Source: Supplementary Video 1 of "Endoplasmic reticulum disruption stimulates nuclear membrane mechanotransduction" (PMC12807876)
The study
The authors image cultured human U2OS cells and zebrafish larvae under stress to test whether the endoplasmic reticulum (ER), whose membrane is normally continuous with the nuclear membrane, affects tension in the inner nuclear membrane.

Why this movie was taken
It is part of the basic description of osmotic stress, with two markers filmed in the same living U2OS cells. Left panel, green: eGFP-KDEL, which labels the ER lumen. Right panel, red: zebrafish cPla2-mKate2, a fluorescently tagged enzyme whose location the authors use as a readout of inner nuclear membrane tension; it also needs calcium. The treatment is hypo-osmotic: the medium is diluted with water containing calcium chloride, lowering osmolarity by 270 mOsm from 341 mOsm. The frames do not label when the dilution was made; the methods describe a few minutes of isosmotic recording first in standard time-lapses. Each frame is one confocal midplane slice. The printed clock (mm:ss) runs from 00:00 to 15:00 over 16 frames, about 1 min apart. Scale bar 20 µm.

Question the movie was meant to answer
Do the form of the ER and the distribution of cPla2 change under hypo-osmotic treatment, and if so, when, where and how are they related in time?

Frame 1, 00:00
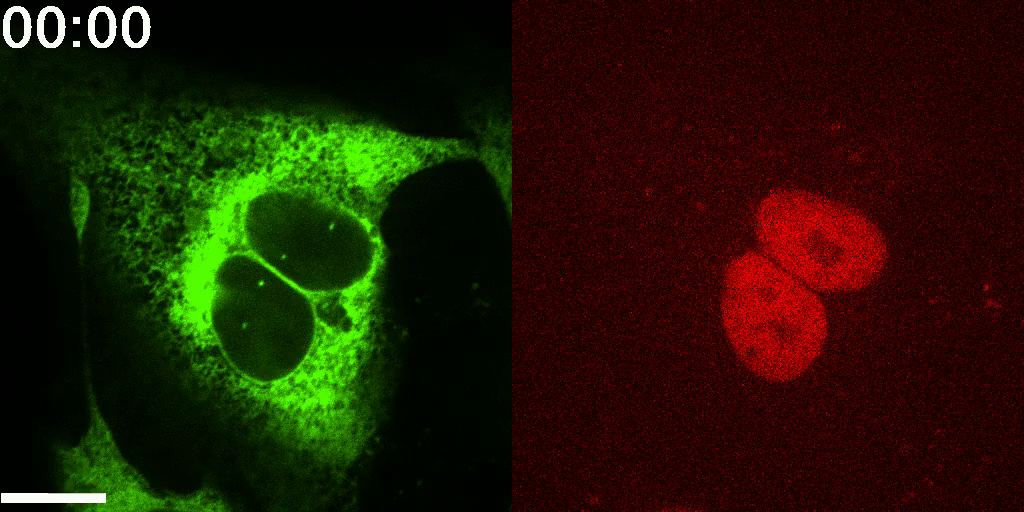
The ER of this U2OS cell is still one connected network. eGFP-KDEL fills a fine mesh at the periphery and a dense mass beside the nuclei, and it continues as a thin rim around each nucleus. That rim is the perinuclear space, the lumen between the outer and inner nuclear membranes, which is continuous with the ER. Two nuclei are pressed together within what looks like a single ER territory, so the cell is probably binucleate. The small KDEL spots inside them are probably nuclear envelope invaginations cut in cross-section.

cPla2-mKate2 is spread through the nucleoplasm, leaves darker areas that are probably nucleoli, and shows no enrichment at the rim. In other work, cPla2 binds the inner nuclear membrane through its C2 domain when calcium is present and the membrane is stretched, which loosens lipid packing. Its diffuse state here suggests low tension, low calcium or both.

Dilution should draw water into the cell and swell the nuclei. A connected ER could supply membrane to the envelope and buffer its tension; the test is whether a change in ER form accompanies cPla2 moving to the rim. The intact network and smooth oval nuclei fit an unstressed cell, probably before dilution, though the frame does not mark it.

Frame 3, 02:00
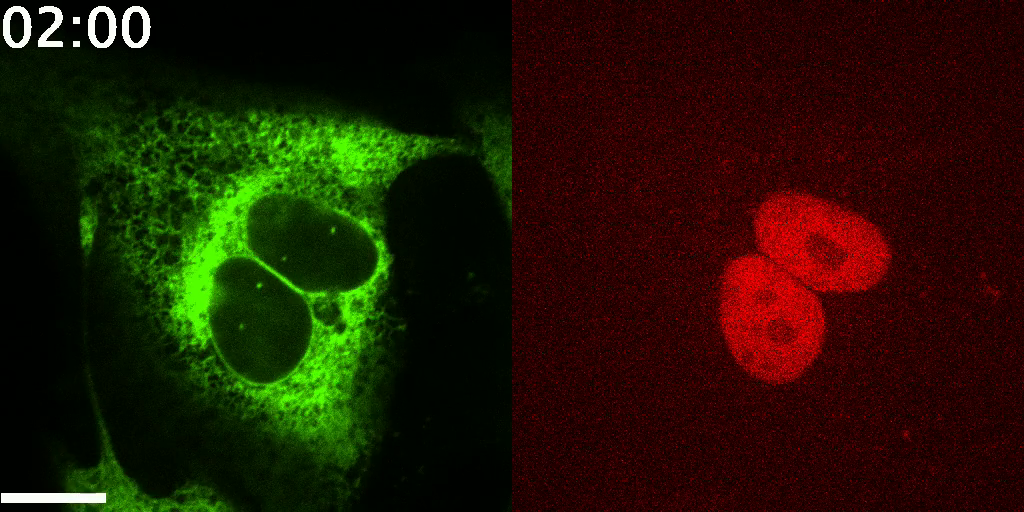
The cell is probably still in isosmotic medium: its ER remains one connected, constantly rearranging network, and the inner nuclear membrane shows no sign of the tension that recruits cPla2. By 02:00 the peripheral KDEL mesh shows wider polygons bounded by distinct tubules in places. Swelling cytosol could push tubules apart, but the nuclei give no support for that: their cross-sections stay within a few per cent of those at 00:00, and their KDEL spots, probably invaginations, persist. ER tubules slide, fuse and form new junctions within seconds to minutes in living cells, so ordinary remodelling, or a slightly different section through a thin periphery, explains the looser mesh as well.

cPla2-mKate2 stays throughout the nucleoplasm, with clear nucleolar gaps and no rim. Its signal is about a tenth brighter, the opposite of what dilution by swelling would do; a slightly changed optical section is more likely than new protein within two minutes. If tension was low before, it is still low, though low calcium alone could also keep cPla2 off the membrane.

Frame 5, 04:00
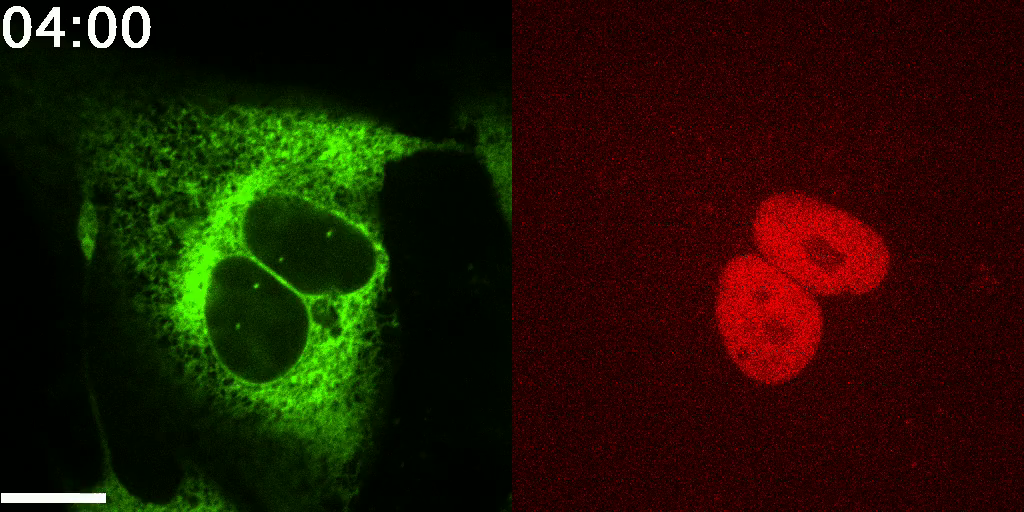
The cell shows no swelling over these two minutes, and its inner nuclear membrane still gives no sign of high tension, so this is probably continued isosmotic baseline. The ER remains one connected network whose peripheral tubules keep rearranging: individual polygons seen at 02:00 are blurred or replaced by 04:00, but the gaps as a whole neither close nor open steadily. Tubules slide, fuse and branch constantly in living cells, so this turnover needs no osmotic cause.

Both nuclei keep the same cross-section to within a few per cent, and their KDEL spots persist, so if these are invaginations the envelope still holds folded membrane. The upper nucleus even has a shallow dent beside the small ER-bounded pocket next to the nuclei, which argues against a taut envelope. cPla2-mKate2 stays throughout the nucleoplasm, without a rim. Folds that could be flattened, together with a connected ER, would give this envelope membrane to draw on if it were stretched.

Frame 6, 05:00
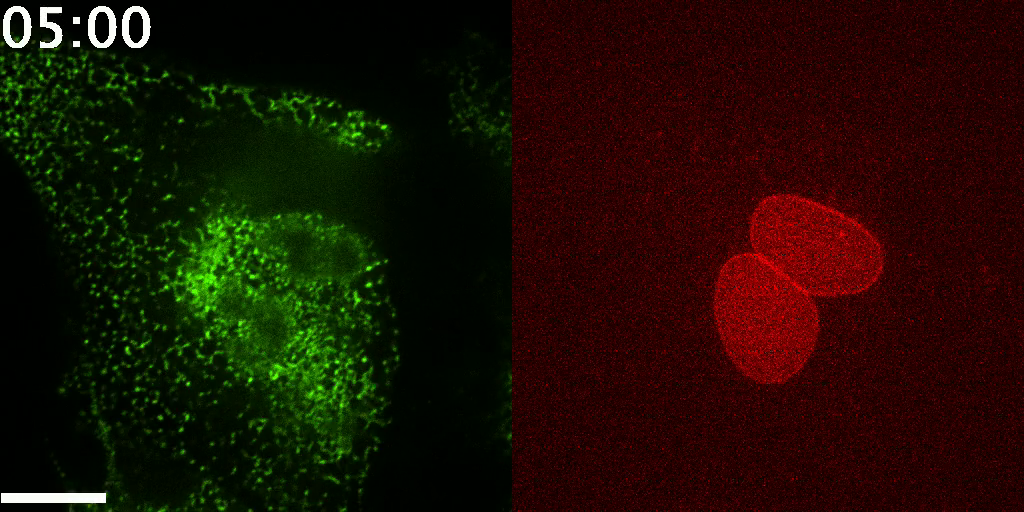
The hypo-osmotic shock has almost certainly arrived between 04:00 and 05:00, so the earlier frames were baseline. Within this minute the ER mesh breaks up into beads and short segments, and cPla2-mKate2 gathers in a thin rim around both nuclei while its nucleoplasmic signal falls and the nucleolar gaps fade. The likely sequence is that water enters, ER tubules swell and pinch into vesicles, and the inner nuclear membrane is stretched enough, with calcium present, for cPla2 to bind.

The nuclear cross-sections barely grow, although their outlines are smooth and the upper nucleus has lost its dent, so tension may have risen by using up slack or by swelling in height. Fragmentation could also cut the envelope off from ER membrane, but at one-minute spacing the order is unresolved.

KDEL now lies over the nuclei instead of outlining them, so that channel probably caught a different plane; some beads may still be connected outside it. The cPla2 rim still encloses full nuclear outlines, so focus alone does not explain it.

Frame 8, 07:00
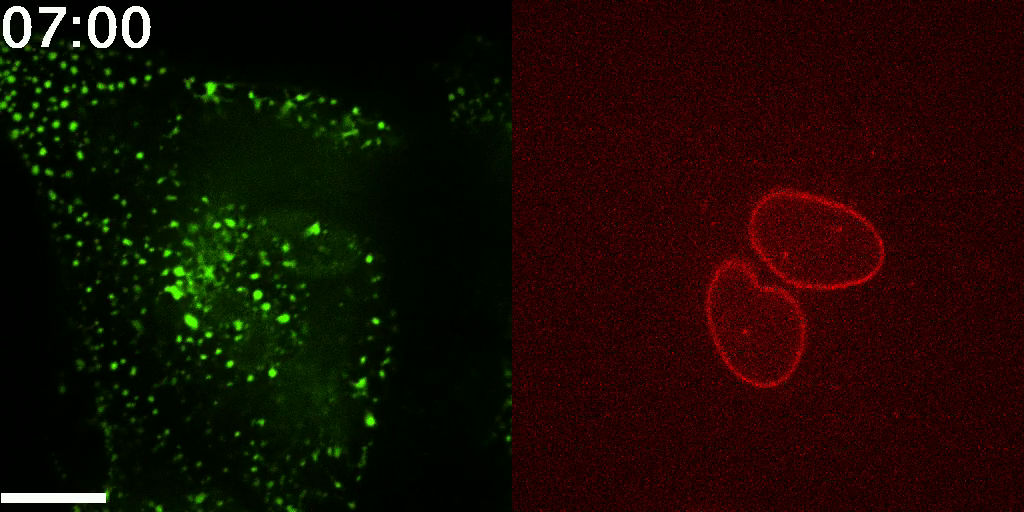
The hypo-osmotic response is now close to full: most of the ER in this slice has become separate rounded vesicles, and most cPla2-mKate2 has left the nucleoplasm, whose signal is down to about a quarter of its 04:00 level, while a continuous rim marks the inner nuclear membrane. Most of this happens by 06:00; over the next minute the rim still strengthens. Peripheral KDEL bodies become fewer, rounder and larger than at 05:00, typically about 1.4 µm and the largest about 2.5 µm across, probably by swelling and fusion of fragments. A hazy patch beside the nuclei and irregular pieces at the cell edge remain.

Sustained cPla2 binding fits an envelope under tension with calcium available, and perhaps with less ER membrane to draw on. The cPla2 spots inside the nuclei lie where KDEL spots lay before the shock, so those invaginations persist.

The nuclear cross-sections do not grow; the lower one becomes smaller as a gap opens and a notch about 2 µm deep faces its neighbour. The notch forms within 1 µm of a pre-shock KDEL spot, so an existing fold has perhaps opened there. Tension is therefore not simply read from outline; a calcium rise probably contributes to binding.

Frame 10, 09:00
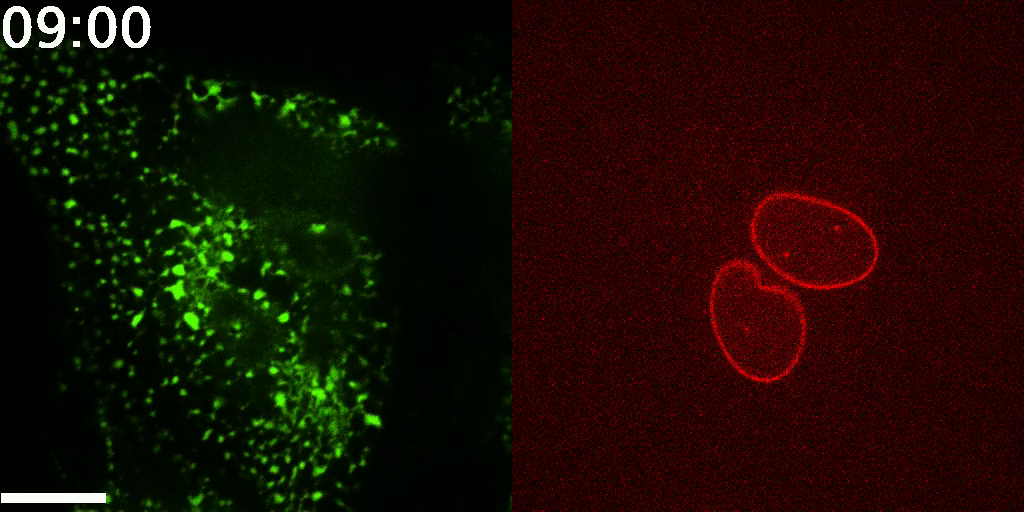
The inner nuclear membrane keeps gathering cPla2, while the ER shows no clear sign of rebuilding its network. The cPla2-mKate2 rim strengthens by about a fifth between 07:00 and 09:00, with the nucleoplasm still low, although both nuclear cross-sections shrink by about 5–7%. Early volume recovery or a different section could shrink them; either way tension, calcium or both stay high enough to hold the enzyme.

A KDEL patch with short branching tubules appears beside the lower nucleus by 08:00 and sharpens by 09:00. It lies where a dense field of fragments was visible at 05:00 and a blur at 07:00, so this perinuclear ER has probably come back into the slice. KDEL still does not outline the nuclei as cPla2 does, and a companion recording with an ER-membrane marker shows the same offset between channels after shock. Peripheral bodies, the fairer test, stay separate and as round as at 07:00. Some local reconnection inside the patch is possible but not shown.

Two KDEL-free pockets, each about 5 µm across, become distinct in the gap between the nuclei near the persisting notch, which fits swollen vacuoles or other organelles there.

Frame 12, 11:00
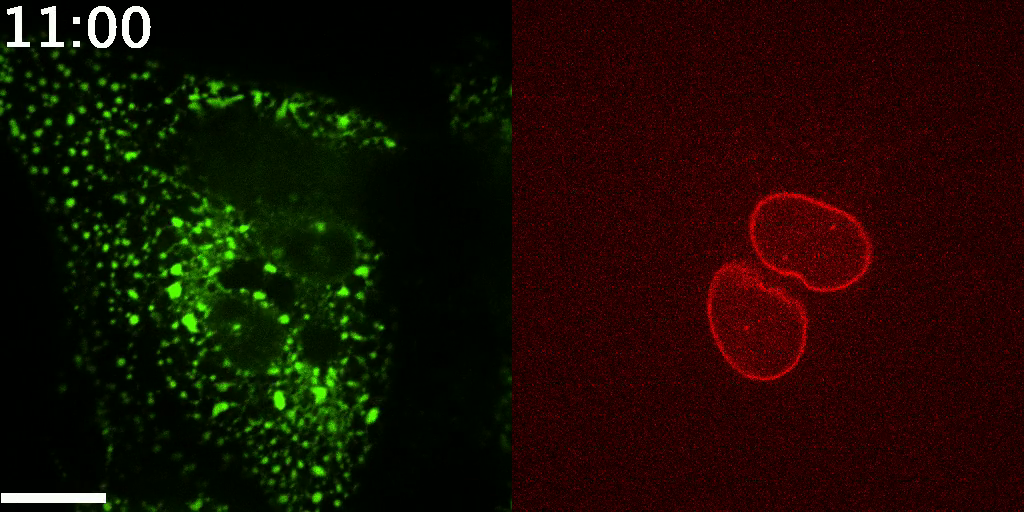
Swollen, KDEL-free compartments may now be pressing on the nuclei, while the first cPla2 returns to the nucleoplasm and the ER stays fragmented. The pockets in the gap become sharply bounded, roughly 5–6 µm across, though only one clearly widens; a third, about 7 µm, becomes distinct beside the lower nucleus, near the small ER-bounded pocket seen before the shock. The upper nucleus flattens by 10:00 and is dented by 11:00, facing a pocket, and the lower nucleus's notch broadens into a blurred, ragged concavity that partly overlaps the other. Vacuoles pressing on the envelope would explain this, but the two markers are not in quite the same plane. In other mammalian cells hypotonic medium produces vacuoles, some within minutes and others much later (PMC11599563); nothing here labels their membrane.

The cPla2-mKate2 rim peaks near 10:00 and at 11:00 is about as strong as at 09:00, but the nucleoplasm is roughly a quarter brighter. The upper nucleus's section keeps shrinking. Early release as tension or calcium eases is possible; an envelope tilted at the dents could also add signal.

Peripheral vesicles stay round and separate, and the mesh beside the lower nucleus looks beaded again, so no ER reconnection is spreading.

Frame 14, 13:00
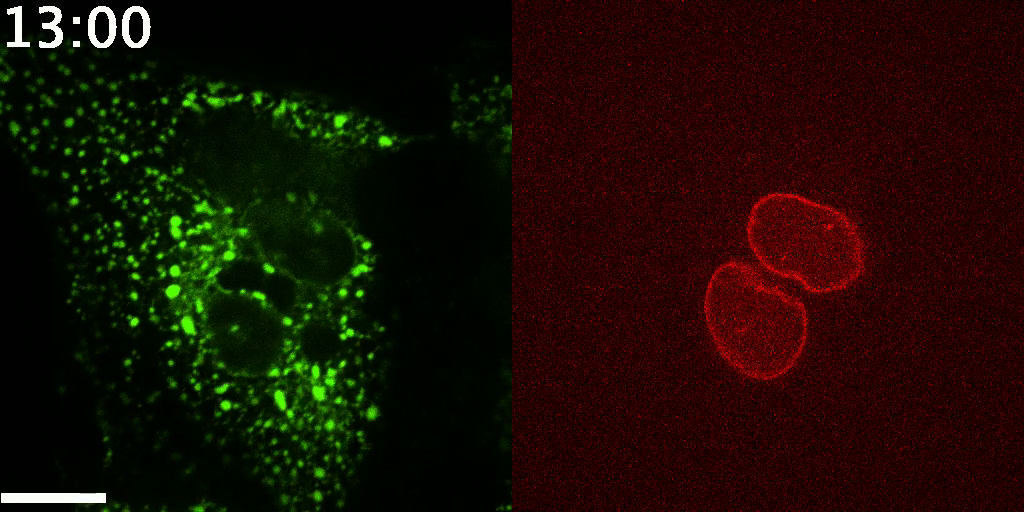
The inner nuclear membrane is now probably relaxing: cPla2-mKate2 is leaving the rim and returning to the nucleoplasm. Between 11:00 and 13:00 the rim weakens by about a tenth and the interior brightens by about as much around both nuclei, away from the dents as well. The total cPla2 signal in each nuclear section stays nearly constant, so the enzyme is redistributing rather than fading. The upper nucleus's section shrinks further and gains a shallow dip on its outer side, away from the pockets, as a slackening envelope would allow. Volume recovery is a likely cause, but falling calcium would release cPla2 too, and a tilted section blurs part of the upper nucleus's rim.

Over the same minutes a faint KDEL line reappears around much of the upper nucleus and the lower nucleus's far edge. The dark nuclear profile in the KDEL channel widens while the cPla2 outline does not, so the ER plane is probably approaching the nuclear midplane; refilling of the perinuclear space is possible but not shown. Peripheral ER remains vesicular, with as many round, separate bodies as before, so cPla2 release begins without visible repair of the network. The dark pockets barely change.

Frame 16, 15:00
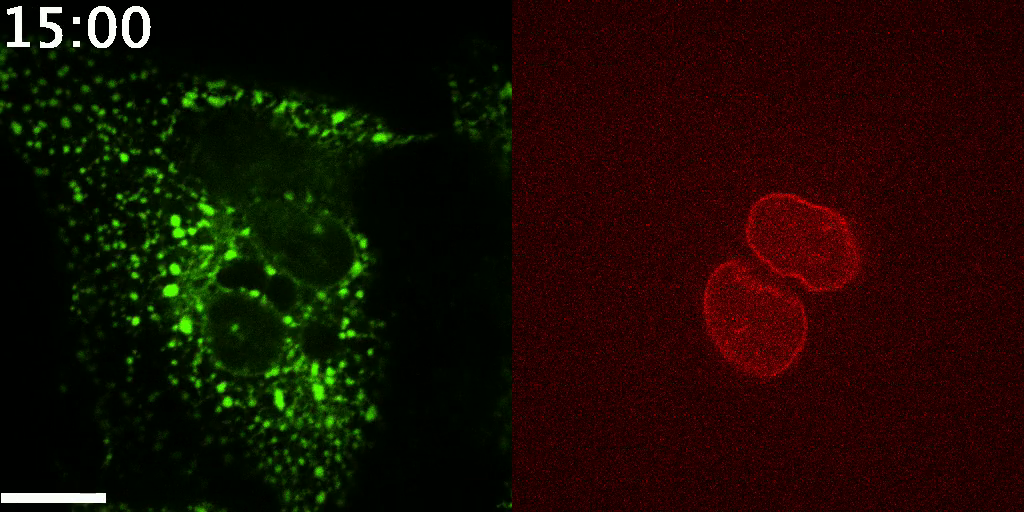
The inner nuclear membrane keeps relaxing, but the cell has not returned to its starting state. Between 13:00 and 15:00 cPla2-mKate2 fades further from the rim and fills more of the nucleoplasm, yet a thin outline remains and the interior holds well under half its pre-shock signal. The upper nucleus keeps its outer dip, and both nuclear sections become slightly smaller; the upper one is now about a fifth smaller than at 06:00. This fits slow volume recovery, although a shifted section would look similar and falling calcium remains an alternative for the release.

The ER in this slice stays fragmented. The KDEL line around both nuclei is easier to follow and fine strands run between beads in the perinuclear patch, but the approaching nuclear midplane can explain both. Peripheral vesicles keep their number, size and rounded form. The pocket beside the lower nucleus becomes smaller, perhaps by shrinking or leaving the plane, while the two between the nuclei persist.

Overall, ER fragmentation and cPla2 recruitment appeared within the same minute, but only cPla2 clearly starts to reverse. The joint onset fits ER buffering of envelope tension; the separate recovery means ER form alone does not set cPla2 binding, and swelling and calcium could drive both changes.

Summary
The ER lumen is continuous with the perinuclear space, so a connected ER could lend membrane to the nuclear envelope. cPla2 reports tension by binding the stretched inner nuclear membrane when calcium is present.

From 00:00 to 04:00 this probably binucleate U2OS cell kept a connected KDEL network and diffuse nucleoplasmic cPla2, so this was probably isosmotic baseline. Between 04:00 and 05:00 the shock almost certainly arrived: the ER broke into beads while cPla2 gathered at both nuclear rims. By 07:00 the ER in this slice was mostly round vesicles, and nucleoplasmic cPla2 had fallen to about a quarter, although the nuclear cross-sections did not grow.

The cPla2 rim strengthened until about 10:00. The nucleoplasm then slowly refilled; release was clear by 13:00 and still incomplete at 15:00, while the upper nucleus's section shrank by about a fifth from 06:00. Volume recovery probably relaxed the envelope, but falling calcium could do the same. Peripheral ER stayed vesicular to the end. Perinuclear strands and a KDEL line around the nuclei reappeared, but the ER plane was probably moving back toward the nuclear midplane.

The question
Yes, both change. The ER turns from network to vesicles throughout the visible cytoplasm, and cPla2 moves from nucleoplasm to the rim of both nuclei. The movie shows this clearly when 04:00 is compared with 05:00 and 07:00. Both changes begin within the same one-minute interval, so their order is unresolved.

In recovery the two separate: cPla2 starts to leave the rim while the peripheral ER remains fragmented. Whether ER near the envelope reconnects first cannot be told, because the ER and cPla2 channels do not show the same plane after the shock. One cell, one slice and no calcium or direct tension measurement cannot show that ER fragmentation raises tension, because swelling and calcium could drive both.

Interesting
1. Sharply bounded, KDEL-free pockets about 5–7 µm across appear beside the nuclei, and dents form facing those in the gap (11:00, 15:00). Swollen vacuoles may press on the envelope. I am fairly sure of the pockets and dents, less sure of their fit, since the two markers differ in plane, and of their identity or force. The first notch (06:00) opened near a pre-shock invagination, so a fold may have set its place. Endolysosomal and plasma-membrane markers, with z-stacks, would test this.

2. cPla2 marks the envelope while the nuclear cross-sections do not expand, strengthens as they shrink (07:00 to 09:00), and also lines concave stretches. Tension may rise through growth in height or loss of membrane reserve, or calcium may dominate; in other work tension lowers the calcium needed for binding (PMC12716060). The mismatch is clear; its cause is uncertain. 3D volume, a calcium reporter and a calcium-independent tension probe would help.

3. cPla2 begins to leave the membrane while the peripheral ER is still vesicular. Falling calcium, volume loss, or reconnection of ER close to the envelope but out of view could each explain it. I am fairly sure of the peripheral pattern. Fast z-stacks with KDEL photobleaching would test continuity with the envelope, and atlastin depletion would test whether ER fusion matters for release.

